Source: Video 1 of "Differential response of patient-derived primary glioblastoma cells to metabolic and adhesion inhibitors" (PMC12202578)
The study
The authors derive primary stem-like cell lines from different regions of human glioblastomas, graded at surgery by 5-ALA fluorescence (strong core, weak rim, non-fluorescent margin), and test how they respond to a FAK inhibitor (GSK2256098) and an F0F1 ATP synthase inhibitor (Gboxin).

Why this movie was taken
It is a pre-treatment recording. The printed label reads "Patient A (N1 non-fluorescent) prior to treatment": line N1, from a non-fluorescent tumour margin, with no drug. "Non-fluorescent" describes the tissue at surgery, not the imaging. Cells sit on soft, matrix-coated PDMS (shear modulus about 1.5 kPa) in serum-free medium. Single greyscale transmitted-light panel, no fluorescent marker. The methods give one image every 10 min, and cells were watched for 24 h before drug; the file has 123 frames and no printed clock. The white bar is a scale bar of unstated length (100 µm in the related figure, not confirmed here).

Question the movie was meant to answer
How do untreated cells of this line behave on the soft substrate, in survival, shape and division, before any drug is added?

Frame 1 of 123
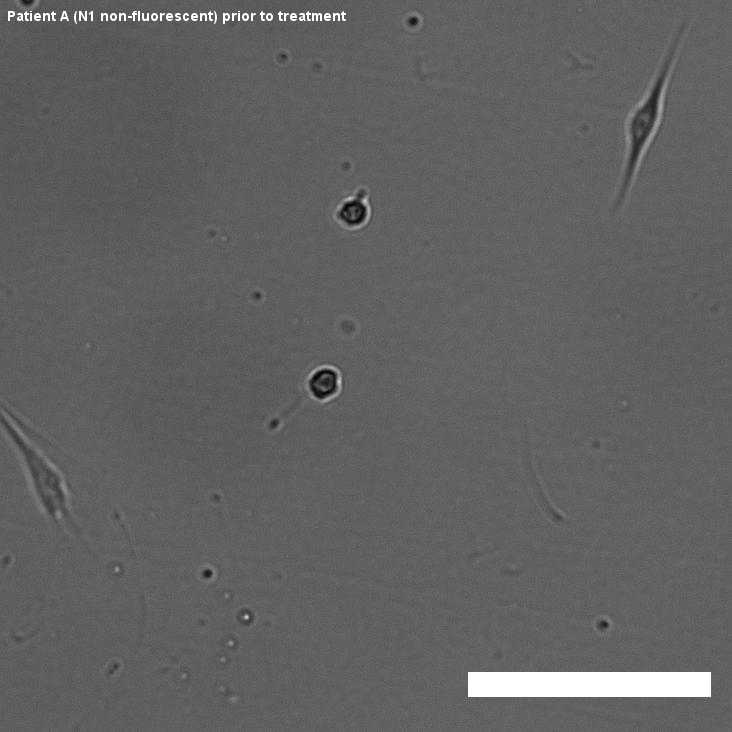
These are tumour cells grown from the non-fluorescent margin of a glioblastoma, the infiltrated tissue that surgery tends to leave behind. Such cells grip matrix through integrins, and focal adhesion kinase (FAK) relays that grip to actomyosin and to survival and migration signals. Mitochondrial F0F1 ATP synthase supplies part of the ATP they use. The study will later inhibit both proteins; here, without drug, the movie asks how the cells survive, hold their shape and divide on a soft gel.

The sparse cells begin in two adhesion states. Two are spread into spindles: one, fully in view, draws its body into two opposite tapering processes, so it must be anchored and polarised along one axis, a form typical of migrating glioma cells. The other two are compact and refractile, meaning they stand tall with little contact with the gel. One has a short knob on its surface; the other has a thin process ending in a small swelling, which could be an exploring protrusion or the remnant of a retracted one.

Rounding alone cannot separate weak attachment, mitosis or early death. No chromosomes or cleavage furrow are visible, so whether these cells respread, divide or break up will decide. Migration cannot be judged from one frame.

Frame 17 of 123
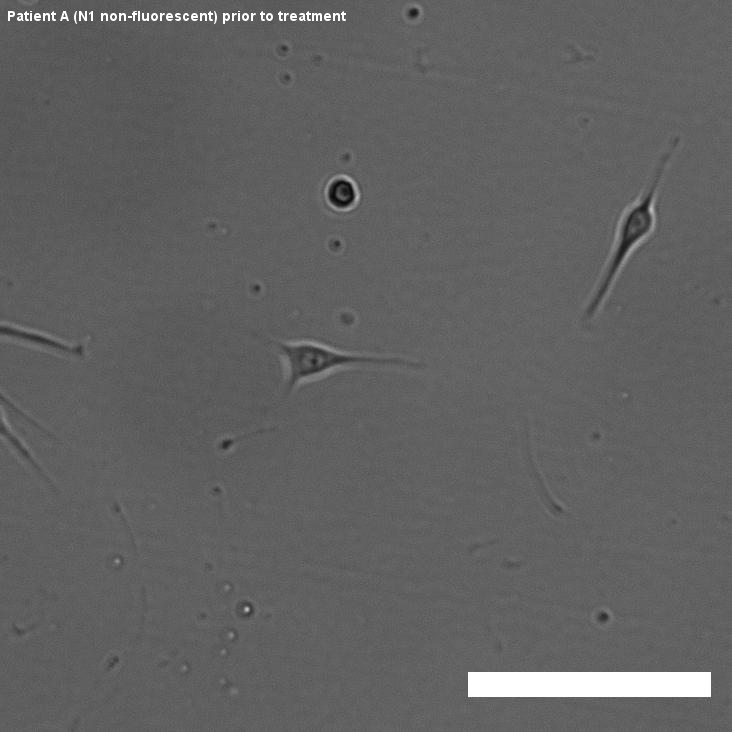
Rounding is a reversible adhesion state in these untreated cells, and the two compact cells have taken different paths over about 2 h 40 min. The lower one spread from sphere to star, then kept one long process and a broad opposite end. It probably built integrin contacts on several sides before actin and microtubules favoured one axis. Its swollen-tipped thread stayed behind as the body moved off, which fits a retraction remnant better than an exploring protrusion. The upper cell flattened with several points and became a spindle within about 30 min, but rounded again by about 80 min and has stayed round, without dividing. Its grip probably failed to mature or contractility overcame it; early death remains possible.

The fully visible spindle cell migrates in steps: it shortened as its rear drew in, then extended its front process as its body followed. Its body has advanced roughly half its starting length along its axis. The other spindle cell migrated out of view, its body gone by about 2 h 30 min and only its trailing process left. Meanwhile a process with a splayed tip entered from a neighbouring cell, probably a different one, because both were in view together.

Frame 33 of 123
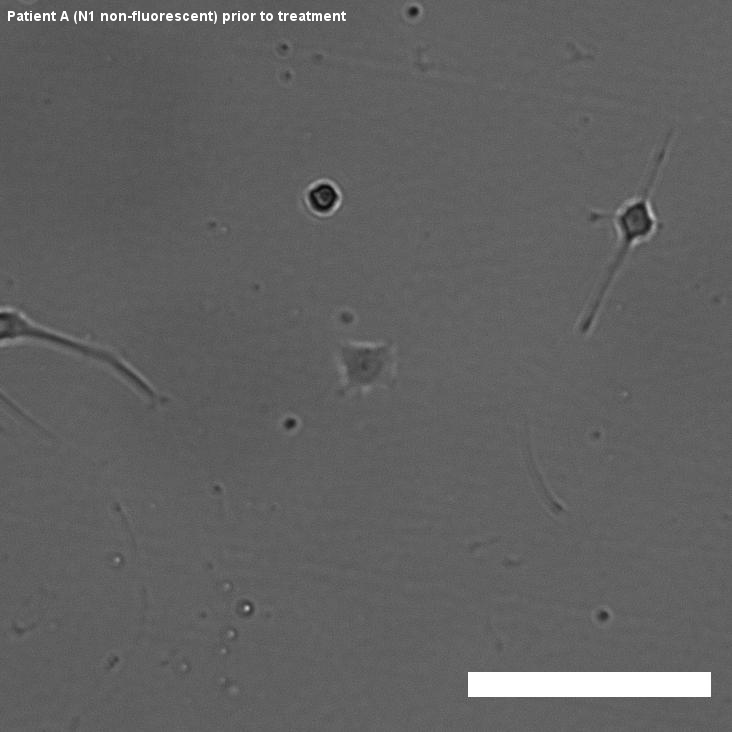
Adhesion in these untreated cells keeps cycling between grip and release. The upper cell, still round before, spread into a star within about 30 min and sent out several changing processes for about 90 min, which argues against early death. No axis won, and it rounded again within 10 min. In that same 10 min the lower cell, which had been following its long process, lost it and rounded too, while the spindle cell compacted over the next 30 min without losing its processes. Contractility probably overcame adhesion in the two that rounded; the close timing could be chance or a shared disturbance.

The lower cell is now one pale, spiky-cornered square, so the rounding produced no division. It has probably respread thin on many sides and lost its polarity, although lysis can also leave a pale cell, so later movement must decide.

The spindle cell stalled: its front process extended, then partly withdrew, and a side process with a splayed tip appeared. By contrast, the neighbouring cell's process kept advancing and its body followed into view.

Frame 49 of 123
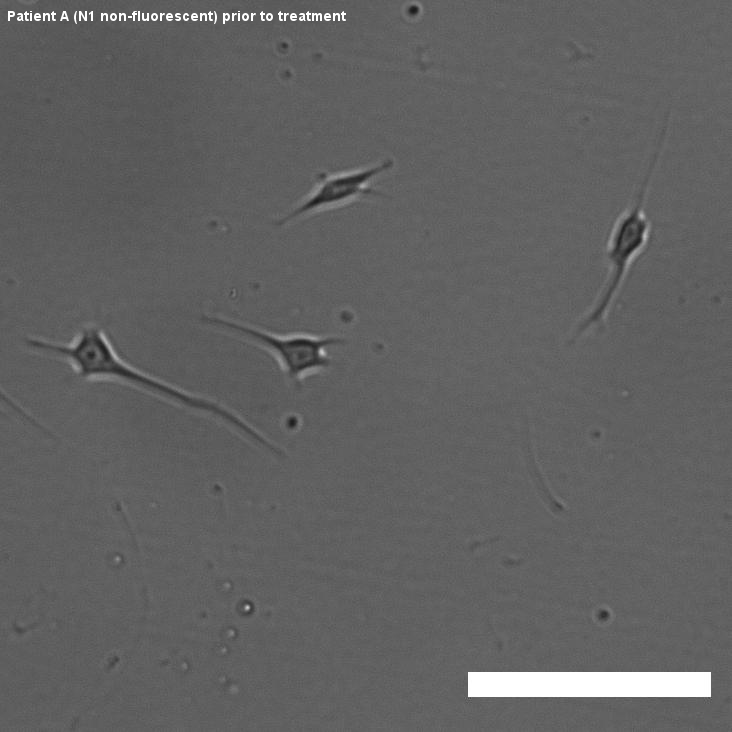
All four cells in view are now spread, about 8 h into the recording and without drug, so the last round of rounding was again reversible. The lower cell's pale square was live respreading, not lysis: within 30 min it became a polygon with a process that has persisted for over 2 h, yet its body has moved only a little along it. Holding a protrusion is evidently not enough for sustained migration; probably its other contacts hold it back. The upper cell stayed round for about an hour more, then respread through a star to a spindle, its third attempt. As in its first, it resolved from several points towards one axis, but this time over more than an hour. It has not divided.

The neighbouring cell migrates persistently: its long leading process keeps lengthening ahead while its body follows, now with a trailing process. This resembles glioma migration in brain tissue, where actomyosin moves the nucleus up behind the leading process, though the motors are not visible here. The spindle cell lost its side branch but remains stalled, probably still tethered by its rear.

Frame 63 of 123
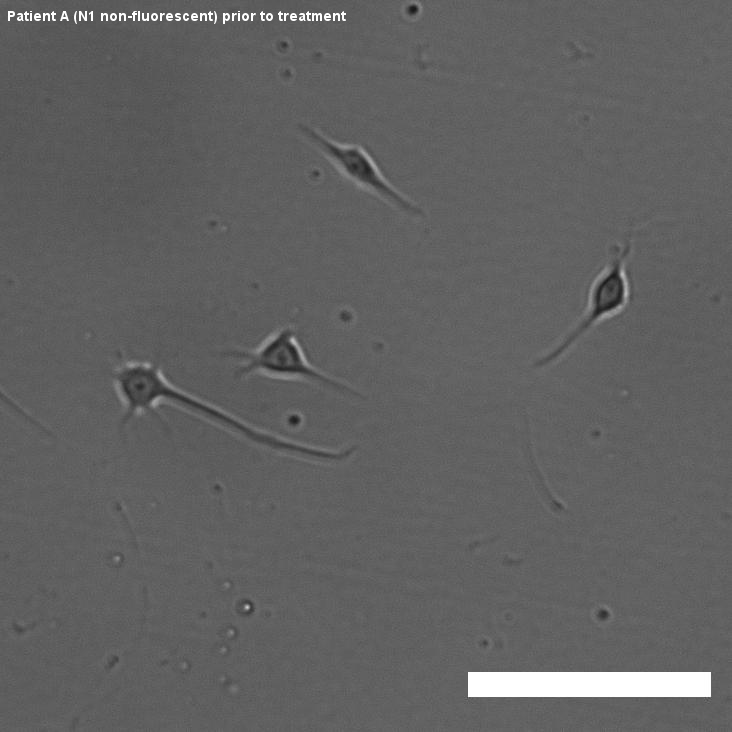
Polarity in these cells is being rebuilt, over about 2 h 20 min, and the release of old attachments seems to set the pace. The spindle cell has ended its stall: its long rear process drew in while its body and front process advanced. This supports a rear tether, probably freed as actomyosin pulled against disassembling adhesions. The neighbouring cell withdrew, regrew and again lost its trailing process, leaving short spikes around its rear. Its leading process kept about the same length, so tip and body advanced together, and the tip has now bent, perhaps beginning to steer.

The upper cell turned its axis sharply by passing through a three-armed form, then losing one arm and keeping a new spindle axis, without rounding. The lower cell lost its long-lived process, became a spiky polygon, and grew a new process on the opposite side within about 50 min. Its earlier polarity was therefore persistent but not fixed. All four cells remain alive and undivided.

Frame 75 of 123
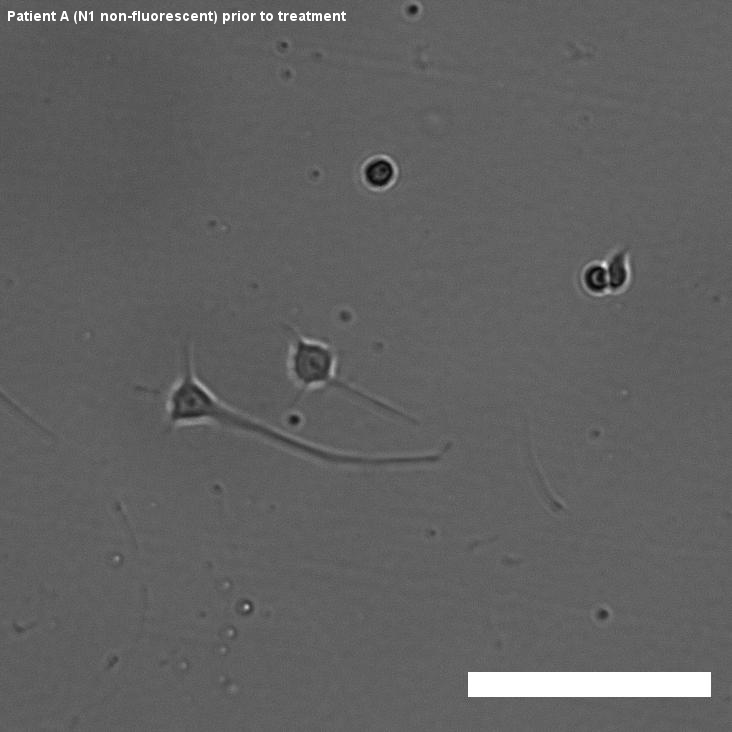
The spindle cell has divided, the first division in this movie, showing that an untreated cell of this line can proliferate on the soft gel. It withdrew its long front process within 10 min and most of its rear process in the next 10, leaving a thin thread above it that probably marked residual attachment. It became a smooth sphere, wider than the round upper cell, and 30 min later was two similar-sized bodies. One now tapers as it begins to respread while its sister stays round, which fits daughters regaining grip at different rates rather than fragmentation. In other cells, mitotic kinase activity disassembles adhesions (PMC9106588), the cortex stiffens, and an actomyosin ring pinches the cell in two; none of this is visible here.

The upper cell had rounded earlier, within 10 min, yet stays single after 90 min. Its past reversals make another adhesion cycle plausible, but delayed mitosis or early death remains possible.

The neighbouring cell's process lengthened along its bend, its tip outpacing the advancing body, which supports steering. The lower cell, still spread, kept its newest long process throughout while an opposite one grew and withdrew, and its body edged toward the side it kept.

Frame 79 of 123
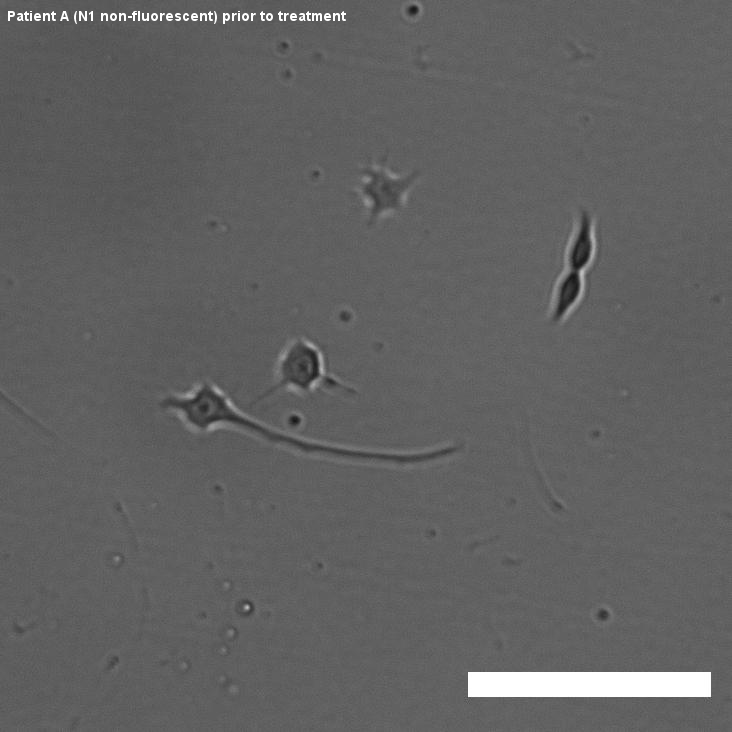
The new daughters are rebuilding adhesion and polarity in opposite directions, so this division yielded two live cells that spread normally. The slower sister stayed round for another 10 min, then tapered away from the first, and within 40 min the two form an end-to-end pair of spindles. Each extends its outer end while they still meet at a narrow waist. Their opposed pull probably lines them up. The waist could be a midbody bridge not yet cut or simple contact; separation would show that any link has gone.

The upper cell stayed round for 20 more minutes, then flattened into a pale star within 10 min. Its arms kept changing, so this was another adhesion cycle rather than mitosis or early death.

The lower cell's long-held process thickened and then shortened sharply within 10 min, while a thin process grew from its other flank, so its recent advance has lost its lead. The neighbouring cell drew in its rear spikes and regrew them as its tip and body crept forward.

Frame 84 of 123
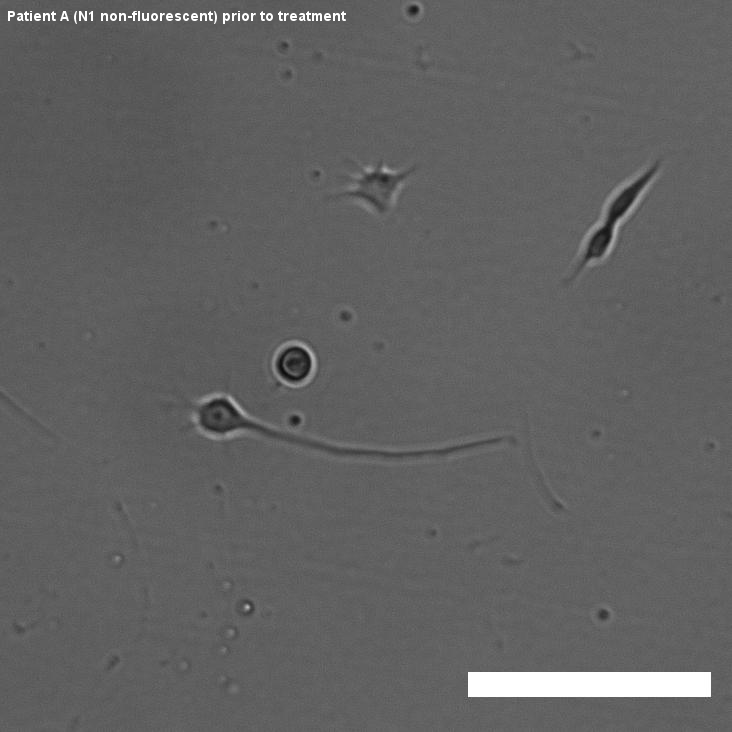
The lower cell is probably entering mitosis, which would recast its recent loss of its leading process as the start of mitotic rounding. It withdrew its remaining processes and became a smooth sphere within about 20 min, wider than when it rounded without dividing hours earlier, and has stayed round for 30 more. A dark bar then appeared across its interior, which fits chromosomes gathered on a metaphase plate, though without a DNA marker that is inference. Separation into two bodies would confirm it.

The daughters of the first division are in a tug-of-war. They stretched apart, then the lower one lost its outer grip and recoiled into a sphere against its sister, whose tip held. It regrew a process within 30 min, while the pair shifted and turned toward the upper sister. The persistent waist favours a mechanical link, either an uncut bridge or cell-cell adhesion.

The neighbouring cell's tip advanced much farther than its body, lengthening the process as its rear drew in to fine fibres. The upper cell remains a star with changing arms and no dominant axis.

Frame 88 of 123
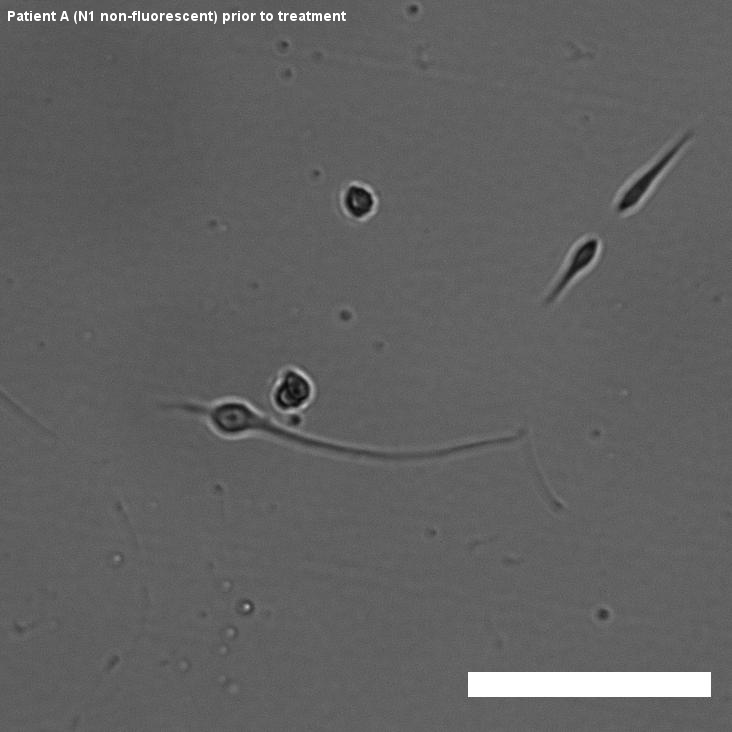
The lower cell has completed the second division in this movie, so the dark bar was very probably its metaphase plate. The bar was still there after 10 min; 10 min later two similar bodies lay on either side of where it had been, as expected when a cell cleaves across its spindle. Their surfaces then became strongly lobed, and within another 10 min they drew together into one compact clump. Blebbing is common as cells leave mitosis, when actomyosin tension outruns membrane-cortex attachment. The daughters probably overlap, but refusion after failed cytokinesis, or early death, remains possible.

The older daughters stretched for about 30 min, then parted within 10 min, their inner ends recoiling into blunt tails. The link had therefore carried tension; whether a midbody was cut or adhesion broke is unresolved.

The upper cell briefly gained a dominant axis, then rounded within 10 min. The neighbouring cell's body and tip both crept forward while its rear fibres gave way to a single trailing process.

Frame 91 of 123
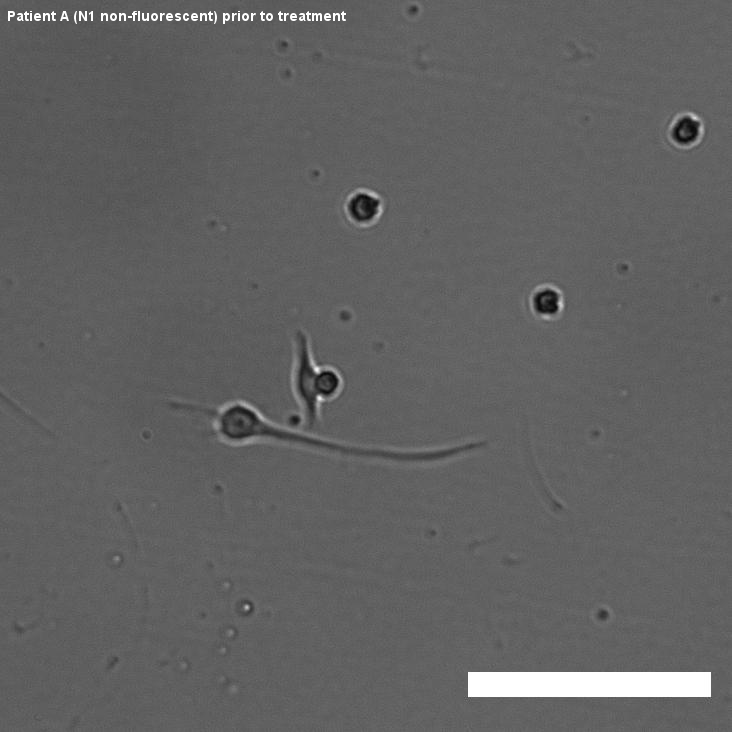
The second division did produce two separate daughters, so refusion after failed cytokinesis no longer fits. The clump passed through one smooth round outline, probably with one sister above the other; 10 min later a flat cell emerged beside its round sister, and it is now a two-ended spindle. The round sister has crossed to its other flank, so it is probably barely attached to the gel and held mainly by its sister. As in the first division, the daughters regain grip at different rates.

The older daughters have moved apart and rounded. Each body drew to where its outer tip had been, the upper quickly and the lower more gradually. Probably the outer adhesions held while contractility reeled in bodies freed by the lost link. This looks like another adhesion cycle, but respreading must confirm it.

The neighbouring cell's leading tip withdrew, mostly in the last 10 min, as its body crept forward and fine rear spikes returned, pausing its front's advance. The upper cell stays round and undivided.

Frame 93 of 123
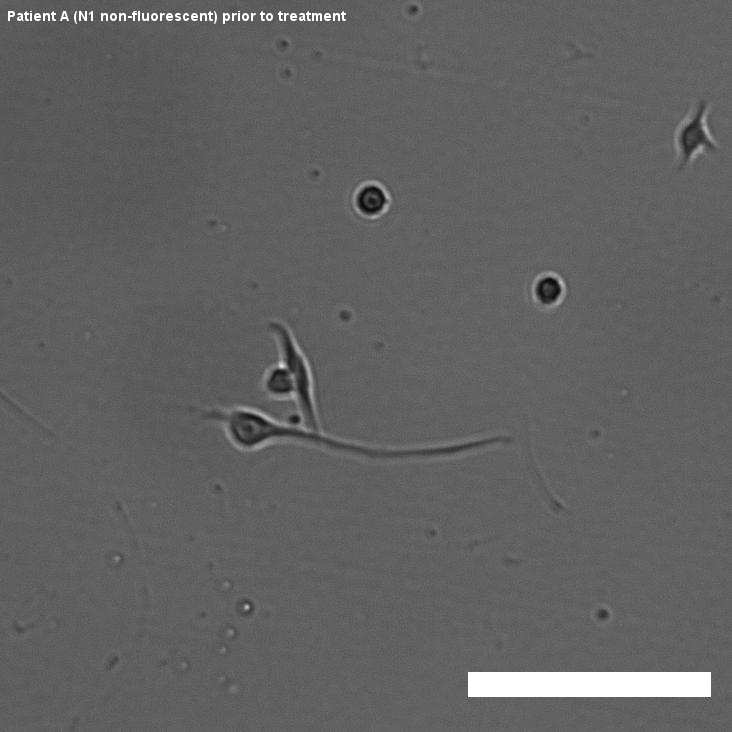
The upper of the older daughters has respread, confirming that its rounding after separation was another adhesion cycle. It first pushed out a small knobbed protrusion, then within 10 min flattened into a several-pointed star, so new contacts probably formed on several sides before any axis was chosen. Its lower sister and the original upper cell are still round, with smoother outlines, so their outcome remains open.

The younger round daughter crossed back over its spindle-shaped sister within about 20 min. This supports weak grip on the gel and attachment mainly to the sister. It now looks paler and more angular, perhaps the start of its own spreading. The spindle sister lengthened and tilted, and its lower end reaches the neighbouring cell's process; whether they adhere or only overlap is unclear.

The neighbouring cell has resumed its advance: its tip regained ground, outpacing the body, which became teardrop-shaped as the rear fibres shortened. The earlier withdrawal was therefore a pause, not a loss of polarity.

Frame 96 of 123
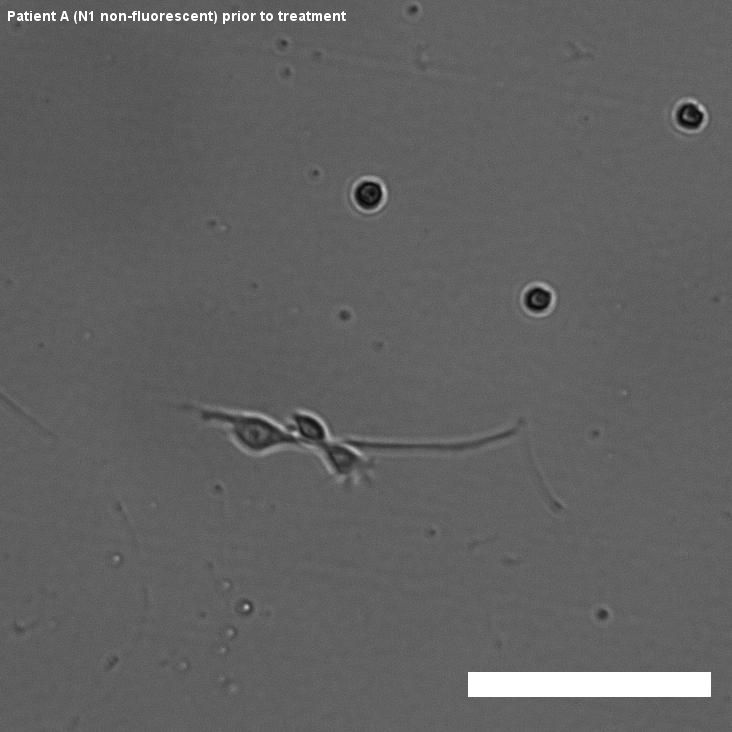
The younger daughters have both spread and are now shifting together over the neighbouring cell's process, so grip on the gel is returning while they stay in contact. The slower sister flattened into a pale, angular sheet within 10 min, confirming that its earlier change was spreading. Ten minutes later the pair lay end to end; then the outer tail drew in and one body crossed the process, fanning out short spikes beyond it, while the other stayed compact behind. Probably the far end gripped while contractility pulled in the tail, but which sister leads cannot be traced.

The upper older daughter narrowed from star to spindle, then rounded within 10 min, so even choosing an axis did not secure its adhesion. Its lower sister and the original upper cell remain round and shift slightly, consistent with weak attachment.

The neighbouring cell's tip advanced to a thin strand on the gel and bent along it, perhaps guided by contact, while its body crept forward and its trailing process thickened.

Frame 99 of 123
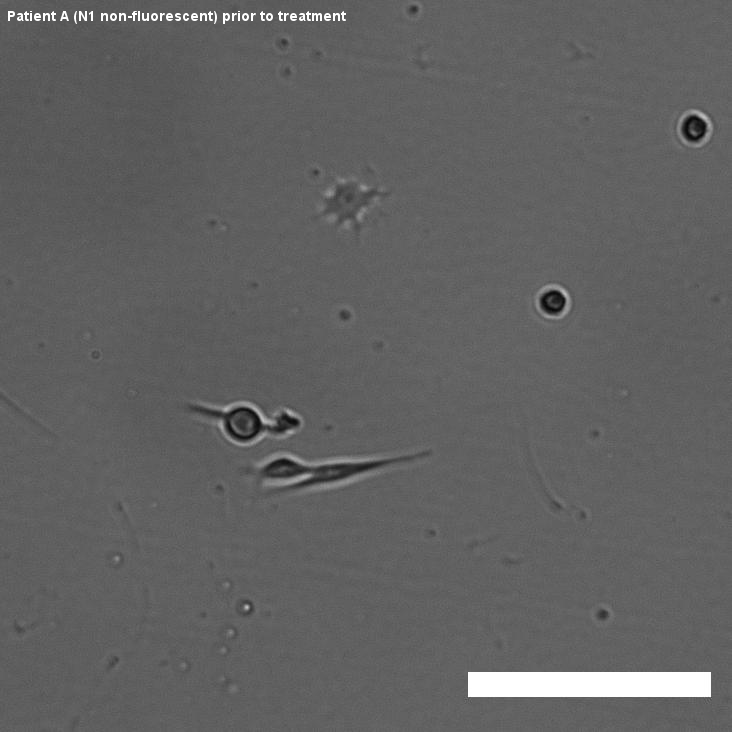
The neighbouring cell, the most persistent migrator so far, has abruptly lost its leading process and rounded. Until 10 min ago its long front was intact, its tip poking past the strand rather than following it, which weakens my contact-guidance idea. Now a crumpled stub remains and the body is a sphere, still attached by its trailing process. The front adhesions probably released and actomyosin reeled the process in. Earlier divisions began with similar withdrawal, so mitotic entry is possible, but so is another adhesion cycle.

The younger daughters have cleared that process and regained polarity. One extended a long spindle on the far side; the compact sister followed across within 20 min, still touching it. They now lie nearly in line, consistent with persistent cell-cell adhesion.

The original upper cell, identified by position, flattened within 10 min and became a many-pointed star 10 min later, so its long rounding was again reversible without division. The older daughters remain round and drift slightly.

